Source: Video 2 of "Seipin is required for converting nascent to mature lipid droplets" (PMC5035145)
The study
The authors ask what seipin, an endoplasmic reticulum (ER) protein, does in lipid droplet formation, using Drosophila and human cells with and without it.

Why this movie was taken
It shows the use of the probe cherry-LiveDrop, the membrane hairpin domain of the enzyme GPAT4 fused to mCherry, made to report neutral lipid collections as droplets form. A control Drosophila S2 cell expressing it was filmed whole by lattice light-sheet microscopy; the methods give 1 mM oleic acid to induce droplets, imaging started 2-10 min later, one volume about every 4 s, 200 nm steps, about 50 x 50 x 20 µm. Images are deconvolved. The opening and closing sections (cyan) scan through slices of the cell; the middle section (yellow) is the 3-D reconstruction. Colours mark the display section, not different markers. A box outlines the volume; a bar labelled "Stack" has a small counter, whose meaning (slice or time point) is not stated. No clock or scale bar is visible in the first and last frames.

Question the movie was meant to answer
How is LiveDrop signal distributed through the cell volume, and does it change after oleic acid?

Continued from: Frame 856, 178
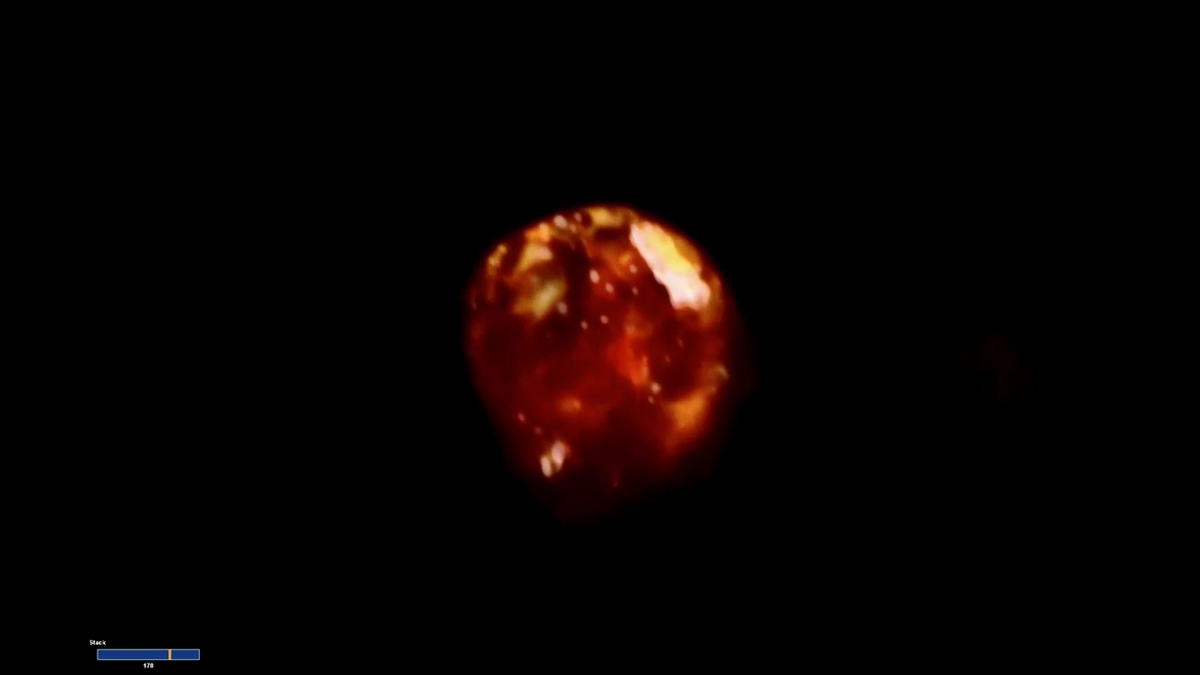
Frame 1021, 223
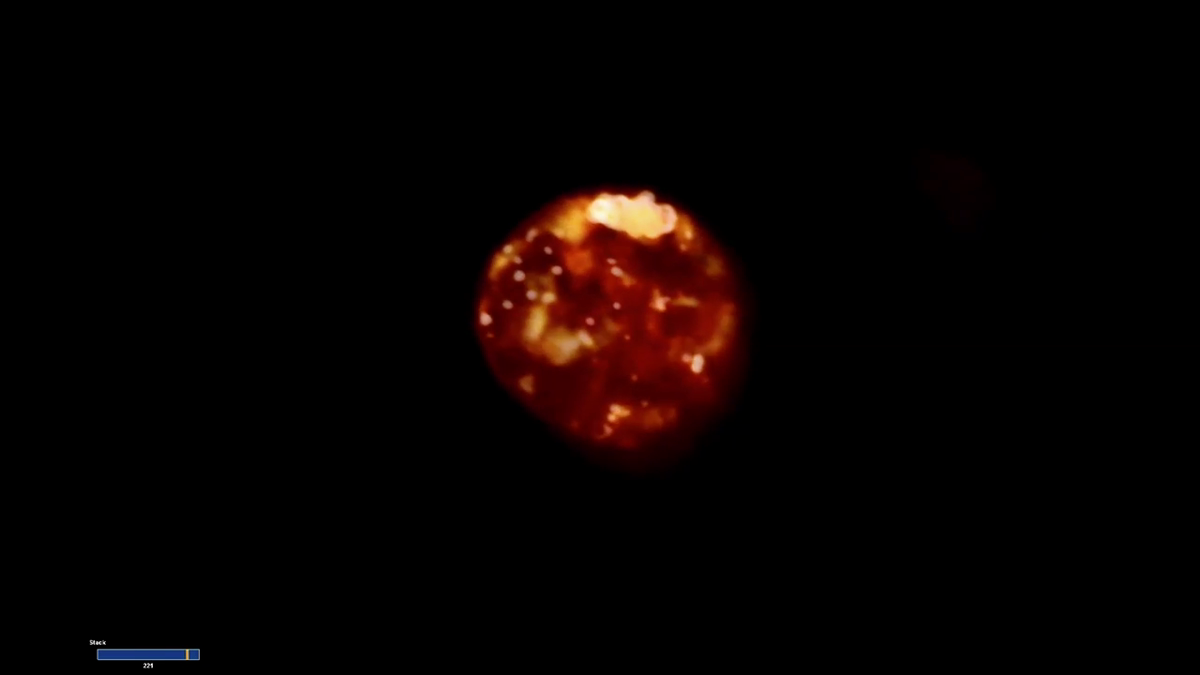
The ER appears to be packing neutral lipid at more sites. Round LiveDrop spots rise gradually from about fifteen to roughly twenty-five, with the densest group forming near the cell edge around the pale ER patch. They stay separate and similar in size, as expected if each site gathers its own triglyceride; seipin may help stabilise these sites, but it is not visible here. The counter reads about 221, or 15 to 18 min at 4-5 s per volume. The large body and the neighbouring cell swing the same way together, so the view is probably turning, and some spots may be newly exposed. The companion fixed view also rises by this stage, so turning is unlikely to explain the whole gain.

The paired body at the far margin opens, as it turns, into adjoining crescents and loops with dark centres, with small round spots and an ER patch just above it. Hollow rims of this kind fit a small cluster of droplets as well as they fit folded ER. The large body's outline becomes knobbly, with bumps near spot size and darker points within them, again suiting clustered droplets.

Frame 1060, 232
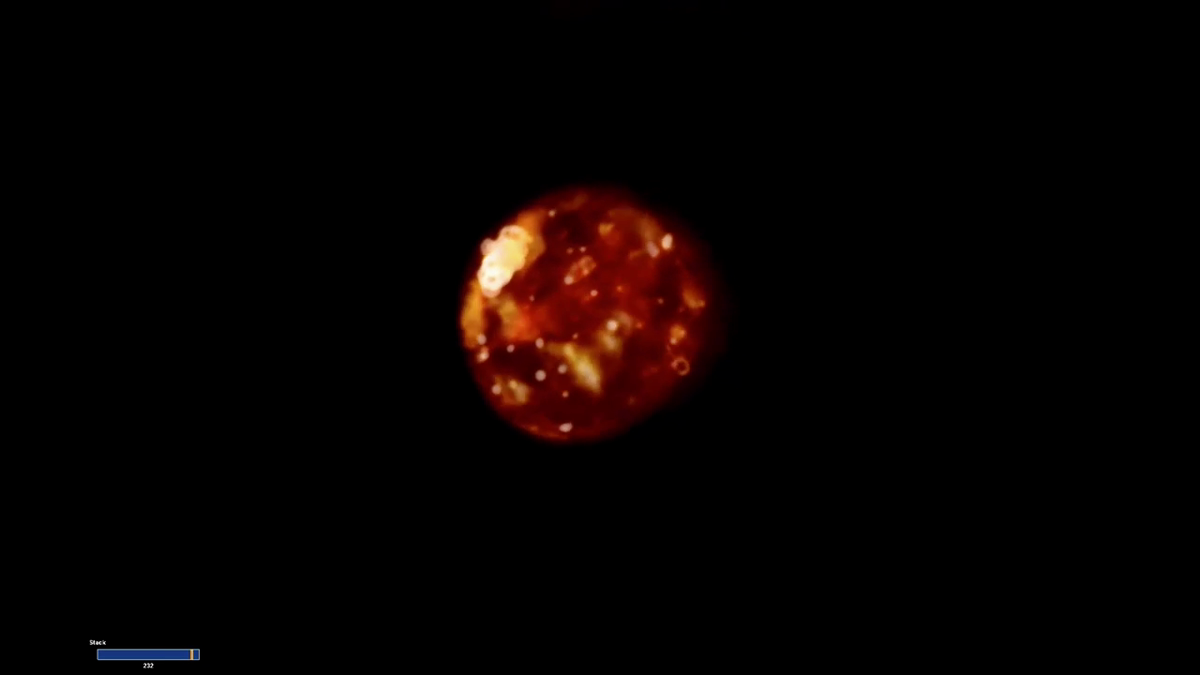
The cell is holding its roughly twenty-five candidate droplets rather than visibly adding more. The counter advances 11 volumes, or about 45-55 s, while the dense body, ER patches and spots swing round together. The spots near the pale patch largely keep their arrangement, so this is mainly a turning view, and their persistence makes them more convincing as droplets held in or against the ER than as passing flicker.

The paired body at the far margin, bright since counter 0, now turns to show a LiveDrop ring around a dark core. It opens from a crescent to a closed circle, as expected of a probe-rich monolayer around lipid that excludes the probe, though a round ER loop or vesicle could look similar. If the volume is about 50 µm wide, the ring is about 1 µm across. Its long presence makes it an older object, not one formed after imaging began.

The large body also shows small rounded rims with darker centres, which suit clustered droplets on or beside dense ER.

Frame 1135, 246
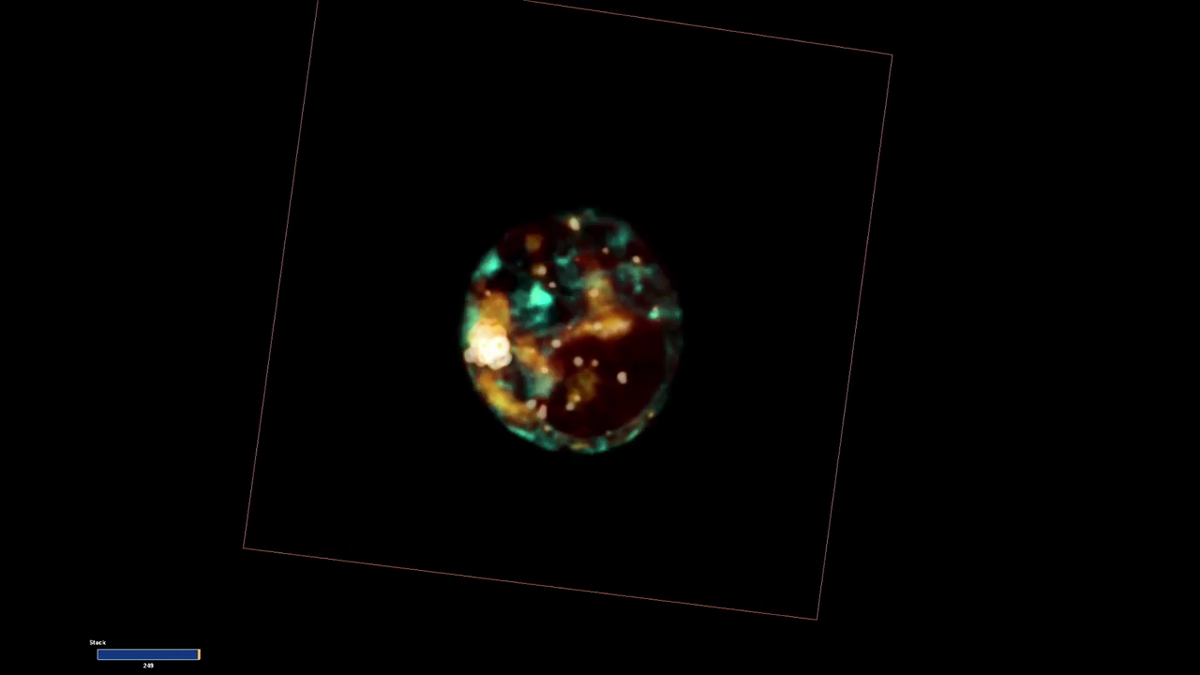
The cell ends the recording with its candidate droplets still in place and its ER still connected. The counter reaches 249, about 17 to 21 min into imaging at 4-5 s per volume, and a section then sweeps in from the side away from the viewer, stripping the volume behind it, so the vanishing ER haze is not probe loss.

The section exposes the large nucleus, bounded by a thin LiveDrop rim, with ER mesh and dense patches elsewhere. Several round spots remain visible across the nucleus after the membrane behind it is removed. They probably lie on or just outside its envelope on the viewer's side, where ER can supply triglyceride, rather than inside it.

As the view turns, the large body resolves into a grape-like cluster of rounded rims, some with darker centres. That favours clustered droplets over stacked ER, though lobed membrane remains possible. The ring at the opposite margin proves to be one of two or three adjoining loops with a small spot beside them before the section removes it: either touching droplets or folded ER.

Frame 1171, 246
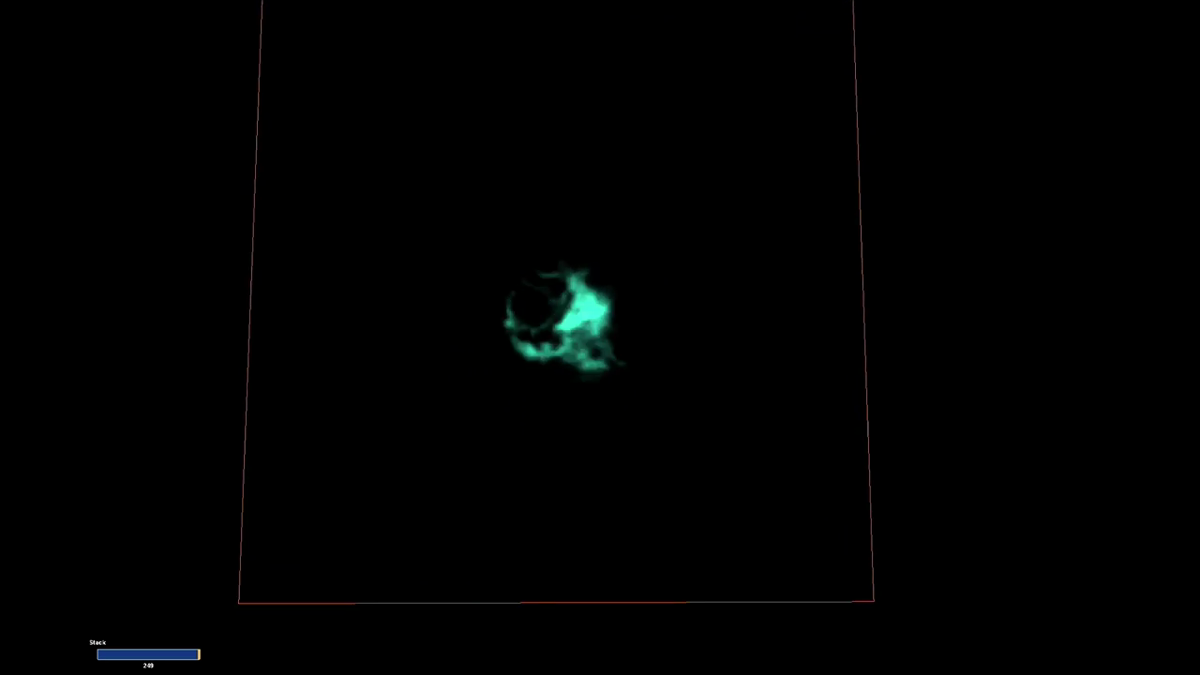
The cell's candidate droplets now prove to sit at fixed depths on its ER. The counter stays at 249, so the shrinking outline is the section moving towards the cap nearest the viewer, not the cell contracting. The section clears most of the nucleus before it reaches the spots that seemed to lie across it. They then appear as discrete LiveDrop puncta among the ER on that side, supporting my guess that they lie on or outside the envelope rather than inside the nucleus.

Other puncta appear briefly along the peripheral ER as the section passes. The large body separates into a smooth, elongated membrane patch and an adjoining group of rounded lobes, so dense ER carrying clustered droplets fits better than either alone.

The last ER, around a probe-free compartment, shows no clear puncta. The opening scan showed few isolated spots, so finding several in true sections makes a real gain after oleate more likely than a turning-view effect. Without a neutral-lipid stain, their lipid content remains inferred.

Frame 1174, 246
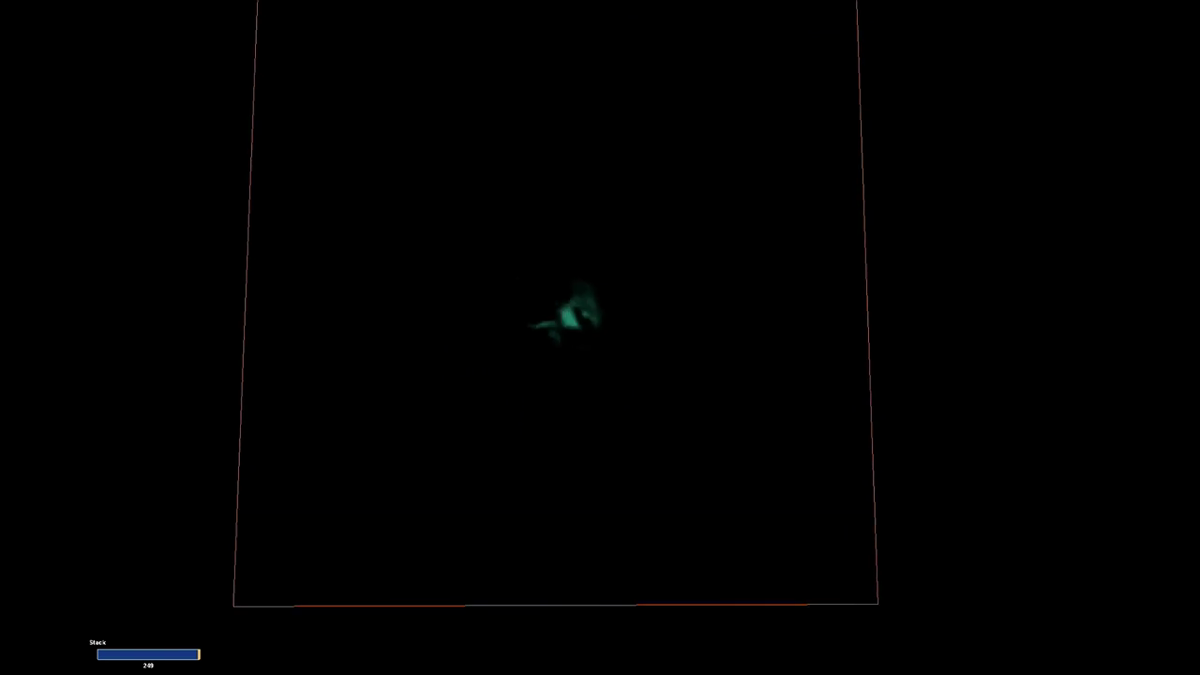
The ER has reached its last visible membrane at the cap nearest the viewer, with the counter apparently still at 249, so the cell has not lost its network. What remains is the tip of the dense patch that lay beside the probe-free compartment, plus a fainter sheet across a narrow gap and a thin, tapering strand. The volume outline keeps its brightness, so the fading is the section running out of cell rather than less LiveDrop. The angular, continuous shapes suit ER sheets and a tubule near the plasma membrane, and no round puncta stand out. Candidate droplets therefore seem to lie mainly deeper in the cell.

Overall, LiveDrop starts mostly in connected ER, nuclear envelope and a dense droplet-like cluster, then also marks roughly twenty-five separate spots over about 17 to 21 min. That fits neutral lipid collecting at many ER sites in a seipin-containing cell. One cell without a lipid stain or an untreated comparison cannot prove that oleate caused it, and seipin's role is not tested here.

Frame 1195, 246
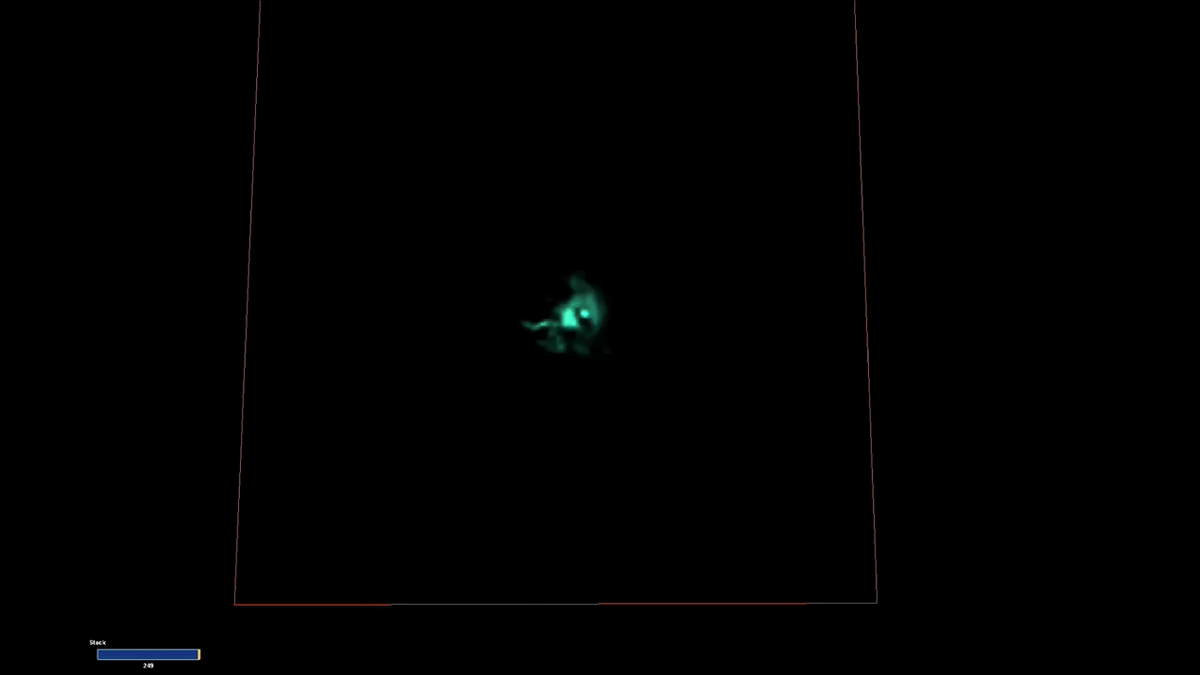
The ER at the cap nearest the viewer is unchanged. The section has passed out of the cell and is coming back in, with the counter still apparently at 249. LiveDrop vanishes completely, then returns first as a small crescent and next as the same patch, sheet and tapering strand seen before. Such an exact return means a fixed structure cut twice, not membrane lost and regrown. The volume outline stays equally bright throughout, so the display has not faded either.

Slightly deeper, the sheet and patch join into an arc of ER with short strands branching below it. A compact, round LiveDrop spot now stands out beside the dense patch, inside that arc, where I had reported no clear puncta near this cap. It could be a small droplet held against peripheral ER, with its core too small to resolve, or an ER tubule cut end-on. If it stays round in the next sections and then ends, a droplet becomes likelier.

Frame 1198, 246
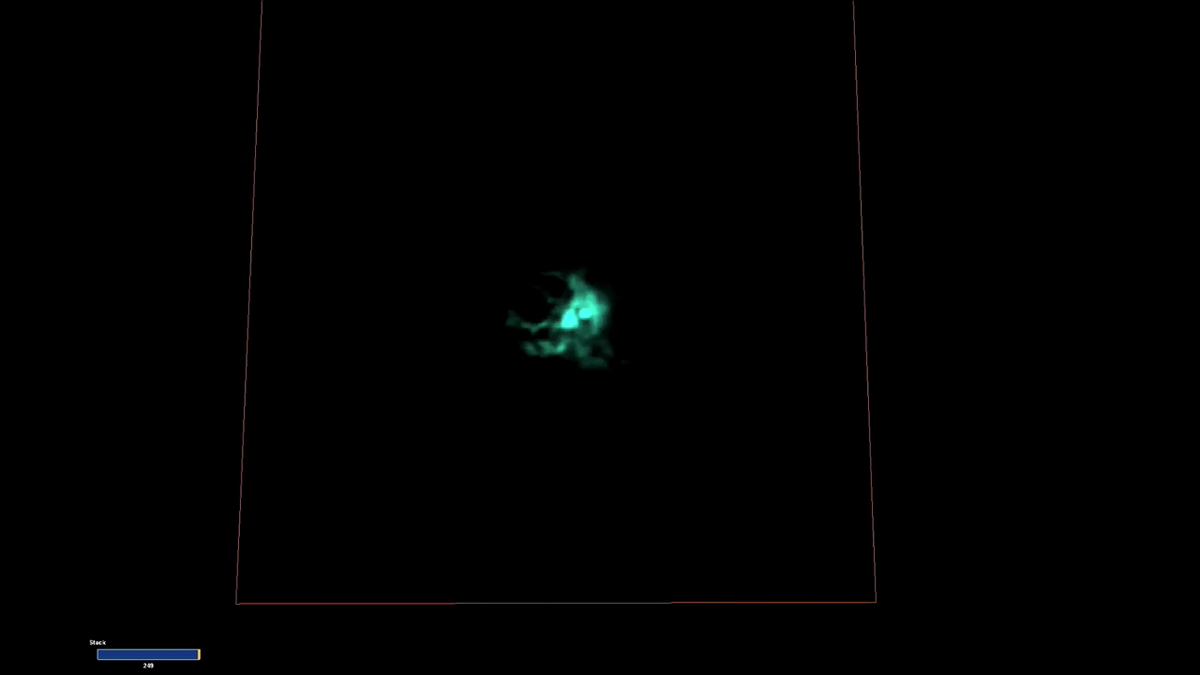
The ER is again seen at a single time point, slightly deeper beneath the cap nearest the viewer: the counter stays at 249, so the membrane that appears is newly entered by the section, not newly made. The compact LiveDrop spot fails the test I set for it. Instead of staying round and ending, it broadens into an oblong patch that nearly touches the dense patch and merges with the surrounding arc of ER. A tubule or fold widening into a sheet now fits better than a lone small droplet, although a droplet pressed against dense ER could blur into it in the same way.

Around it, the ER opens into a cortical network. The tapering strand now ends in a small flared patch, thin strands curve partly around a probe-free space, probably a vacuole or cytosol, and the fragments below join into a patchy band. No clear isolated puncta appear here, which still suits candidate droplets lying mainly deeper.

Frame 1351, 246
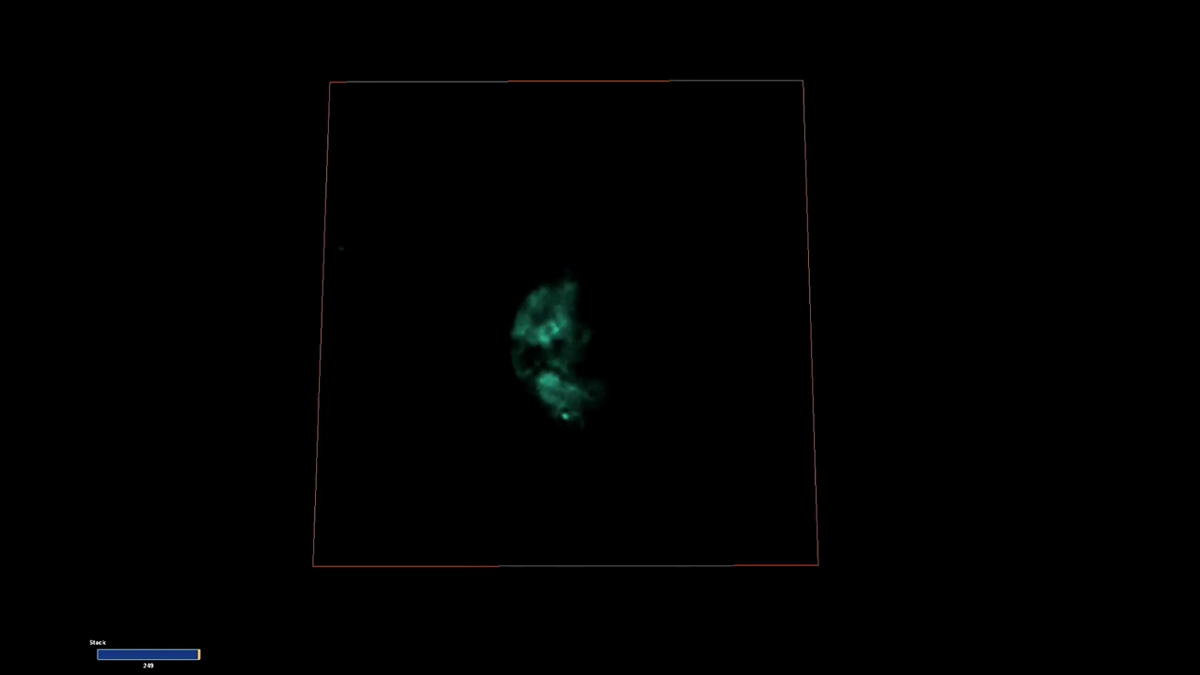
The cell holds its candidate droplets at many depths on one continuous ER. The counter stays at 249, so the swelling and shrinking outline is a section crossing from the cap nearest the viewer to the far one, not growth. Isolated LiveDrop puncta appear first on the near side. Past mid-cell, several small round ones sit in the ER mesh between the nucleus and the cell edge, confirming in true sections that they are not an effect of the turning view.

The large body runs along the cell edge as a mostly smooth crescent with a rounded, dark-centred lobe at one end, still fitting dense ER carrying droplets.

Toward the far cap, the body at the opposite margin is cut through. It begins as a bright two-lobed mass with a fainter loop beside it, and a few sections on it is a closed LiveDrop ring about 1 µm across around a dark core, standing clear of other ER. This matches the adjoining loops seen in the turning view. A small group of droplets is now likely, although vesicles or an ER whorl remain possible. The final cap shows mottled ER with one marginal spot.

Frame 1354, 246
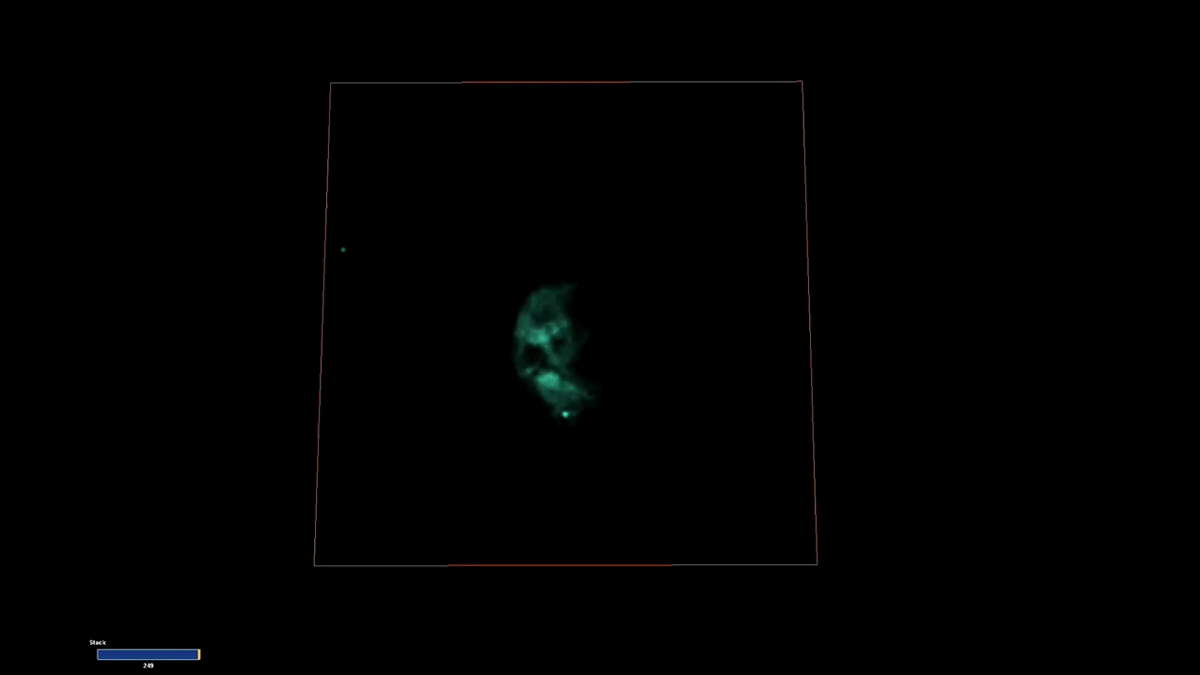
The cell's ER shows no new response. The counter still reads 249, so the small differences come from the section shifting slightly in depth within the far cap. LiveDrop dims while the volume outline keeps its brightness, so there is simply less membrane in the slice.

The marginal spot stays round and stands out more sharply from the surrounding ER, which suits a small droplet better than a tubule widening into a sheet, though a tubule end remains possible. By contrast, a tiny loop in the upper ER patch blurs into solid membrane, as a gap in folded ER would. Below it, an oblique strand now divides two probe-free spaces, probably vacuoles or cytosol. A separate point sharpens near the volume's edge, with no ER visible around it, so it could be a neighbouring cell's tip or debris and should not be counted as a droplet.

The movie therefore supports LiveDrop gathering at discrete sites while remaining in the ER, but lipid content, oleate dependence and seipin's role need separate tests.

